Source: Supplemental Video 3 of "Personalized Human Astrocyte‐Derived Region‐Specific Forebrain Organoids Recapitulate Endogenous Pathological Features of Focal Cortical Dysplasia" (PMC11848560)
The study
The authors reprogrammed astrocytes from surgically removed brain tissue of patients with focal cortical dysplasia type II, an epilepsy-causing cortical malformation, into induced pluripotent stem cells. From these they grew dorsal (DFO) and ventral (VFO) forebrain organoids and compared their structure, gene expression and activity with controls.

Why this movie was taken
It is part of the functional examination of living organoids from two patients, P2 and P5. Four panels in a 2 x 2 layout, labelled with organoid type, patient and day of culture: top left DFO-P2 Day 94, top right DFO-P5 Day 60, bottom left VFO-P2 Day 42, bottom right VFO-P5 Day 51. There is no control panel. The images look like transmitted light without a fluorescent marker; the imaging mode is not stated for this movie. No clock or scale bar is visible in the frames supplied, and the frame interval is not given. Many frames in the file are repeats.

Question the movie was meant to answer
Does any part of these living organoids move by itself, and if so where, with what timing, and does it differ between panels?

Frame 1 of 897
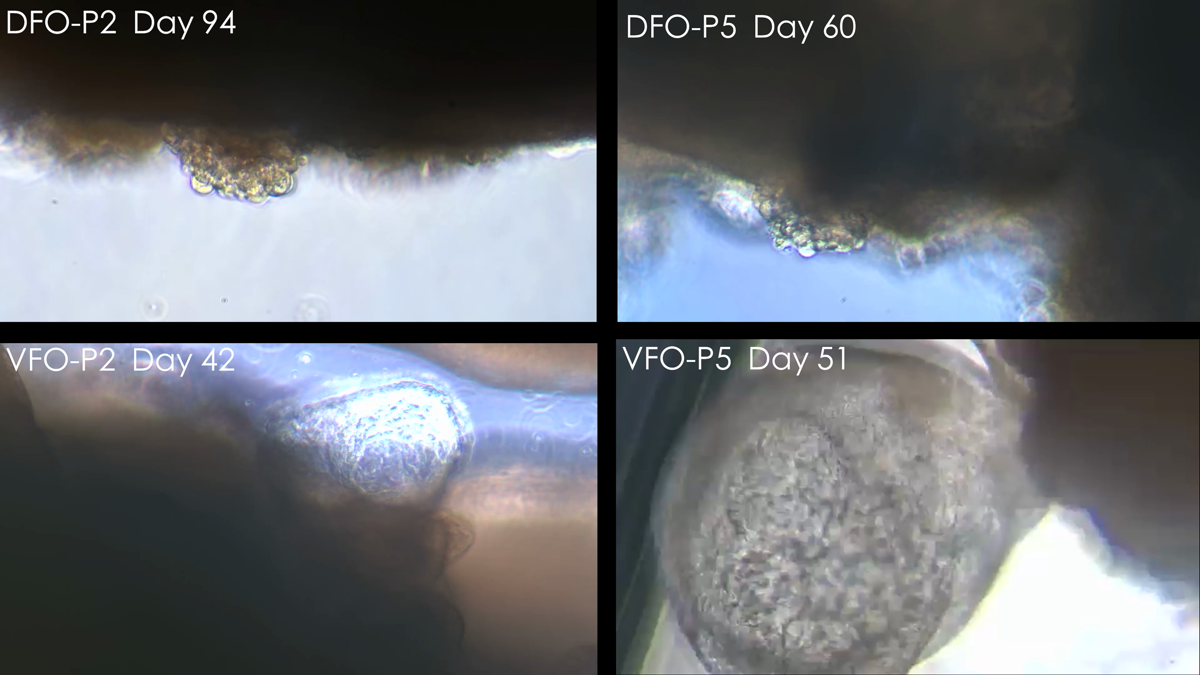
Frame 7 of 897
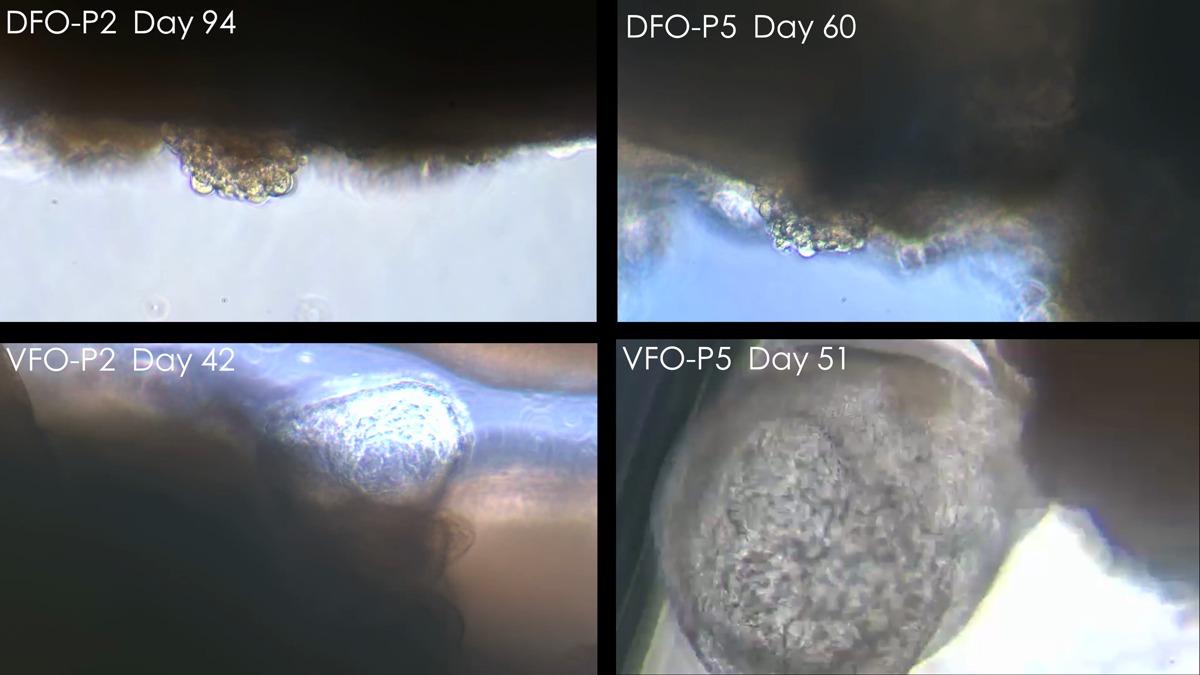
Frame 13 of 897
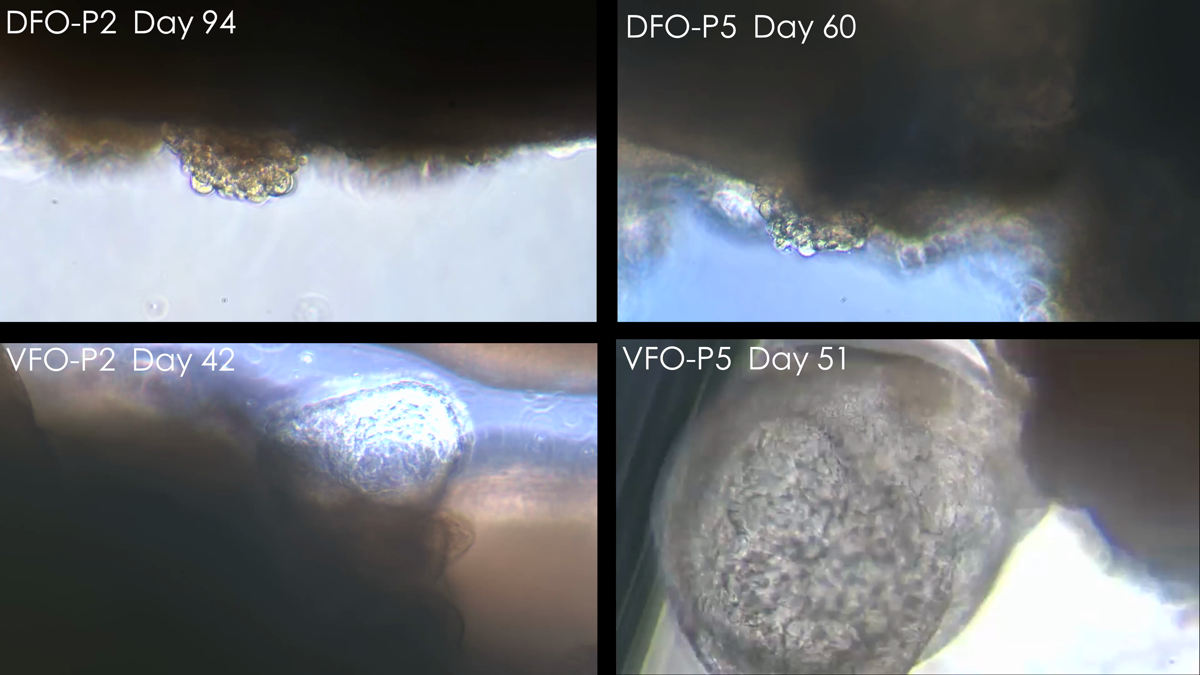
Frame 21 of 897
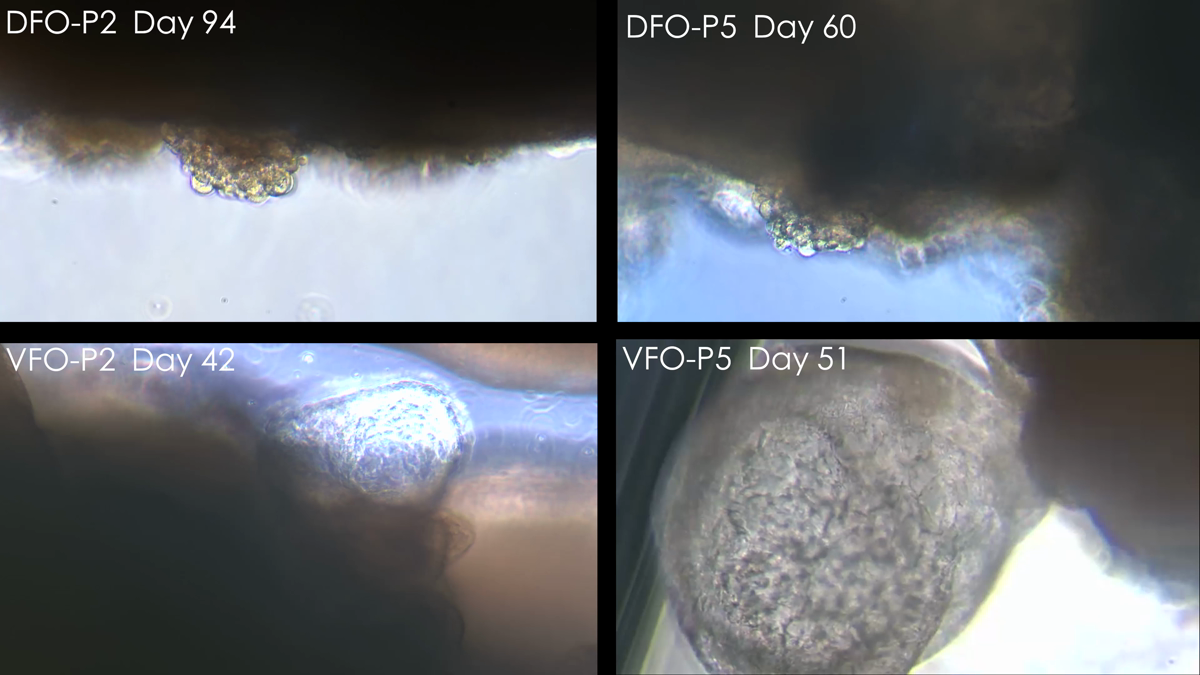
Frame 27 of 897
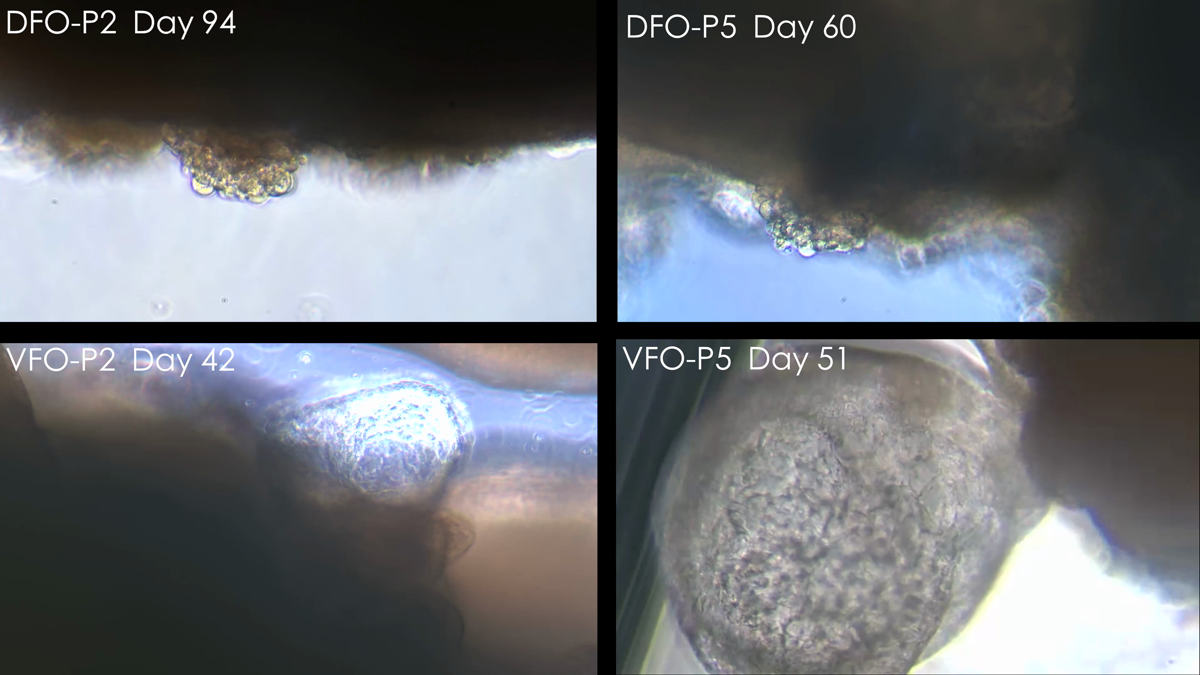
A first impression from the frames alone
Local, repeated contraction in all four forebrain organoids, each on its own rhythm. Frames, as followed in the notes: a small patch in each organoid moves for a few frames, recoils and waits, while the opaque tissue beside it stays nearly still. Mean intervals are about 34 (P2 dorsal), 44 (P5 dorsal), 24 (P2 ventral) and 25 frames (P5 ventral). The kymograph independently shows the P5 ventral series across the whole movie. Established knowledge: forebrain neurons and glia do not visibly displace tissue when they fire, whereas cardiac, smooth and skeletal muscle-type cells do. Inference: each preparation contains a contractile, self-paced patch, perhaps off-target mesodermal or neural crest-derived muscle. Recurrence in two patients and two protocols would suggest a property of the lines or the culture more than one stray colony, but the organoids may have been chosen because they moved, and there is no control.

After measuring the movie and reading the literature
Brain organoids with beating heart-like patches, already reported
In all four filmed brain organoids one area really does beat, each at its own pace, but this is what the source paper made the film to show: patches of heart-muscle-like cells.

Two tests needed to name the tissue are missing: no stain or drug test of the filmed patches was found, and no control organoid was filmed fast enough to show a beat. The movies therefore show contraction, not cell type, and cannot say that controls do not beat.

What is seen is firm. In 4 of 4 organoids one area contracts, recoils and rests, at mean intervals of 34.2, 44.2, 23.5 and 25.5 frames over 26, 20, 32 and 35 beats. The patch changes more than twice as much as loose or neighbouring tissue in 110 of 112 testable beats, and as opaque tissue or background in 112 of 112. The encoder makes a step every 30 frames, but in 63 of 63 beats free of such a step the patch still exceeds both references. The four rhythms are uncorrelated, so a jolt to the recordings as assembled is excluded.

Some measurements qualify the first reader's words. Ventral P2 moves only about 0.4 px and was missed before drift was removed. In ventral P5 much of the cyst moves, and in dorsal P5 neighbouring tissue is tugged along.

The best explanation is off-target heart-muscle-like tissue, and the source paper says so. It cites this movie for rhythmic beating in about 16.6% of organoids from these two patients, circles three of the four filmed patches (Fig 5A-C), and shows calcium pulses, a heart-like electrical train and cardiac transcripts (Figs 2, 3, 5). I recovered 14 and 24 calcium pulses from Video 4. Against a strictly patient-specific reading, controls have a low but visible bar for the cardiomyocyte-like cluster in Fig 3D, and the clear cardiac block in Fig 2E belongs to P2 and P5, not to all five patients. I could not resolve a beat train in Video 5. The BMP/WNT cause is the authors' inference; the reader's neural crest alternative is neither needed nor excluded.

A small remainder: ventral P2 makes no beat after frame 777 while nearby tissue still trembles. Intervals lengthen significantly in 2 of 4 organoids only. Cooling or light during filming could do this, and single recordings cannot tell.

The nearest known paper is the source itself. A 2026 review restates it, and designed multi-lineage gastruloids are a looser relative. The finding is real and read correctly, but already published, so its interest as a new finding is low.

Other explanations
1. Smooth or skeletal muscle instead of cardiac (about 5%). For: any muscle can twitch, and no filmed patch was stained. Against: long regular trains, cardiac transcripts, heart-like electrical train.
2. Vibration, medium flow or encoder steps (under 1% for the main rhythms). For: both a 30-frame step and a 12-frame tremor exist. Against: 63 of 63 keyframe-free beats exceed both references, peaks are not significantly enriched at keyframes, and rhythms are uncorrelated between panels.
3. Cilia or fluid pulses in a cyst (about 1%). For: both ventral sites are translucent. Against: discrete contraction and recoil, also in solid clusters. Inference.
4. Neuronal discharge moving tissue (under 1%). Against: established knowledge; the paper records neuronal bursts separately (Fig 5H).
5. Neural crest origin: not excluded, but not needed. TBXT, PDGFRA and HAND1 point to mesoderm.

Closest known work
PMC11848560 (source, opened): same organoids, same movie, same conclusion. Left over: interval statistics for this movie, and the slowing and stop.
PMC13008676 (opened): review restating the source's cardiomyocyte-like cells; no independent observation.
PMC8140076 (opened): neural tissue beside trunk mesoderm and endoderm in human gastruloids; the lineages are intended there, not off-target, and its contractility refers to earlier work.
PMC6177485 (abstract only): mesoderm-derived microglia arise in cerebral organoids; no contraction reported in the abstract.
Searches for beating or muscle in brain organoids returned no other direct case; this is a limited search, not proof of absence.

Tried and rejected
The first component analysis without drift removal missed the VFO-P2 rhythm. After drift removal a height threshold still found only 11 peaks for the VFO-P2 cyst and 21 for its left foot; a prominence criterion gave 32. So the VFO-P2 count depends on method; its rhythm does not (autocorrelation 0.68-0.70 at lag 24). The undetrended count for DFO-P2 was 25, interval 35.7 with one missed beat. Raw frame differences give a false 30-frame period. Optical flow in calcium Videos 1, 2 and 5 is confounded by brightness and drift, and gives large values even for control VFO-C3, so it was not used as evidence about controls. General slowing across panels was rejected: 2 of 4 only. Beats and mechanical tremor share a panel in DFO-P5 edges; those edges were not counted as beating tissue.

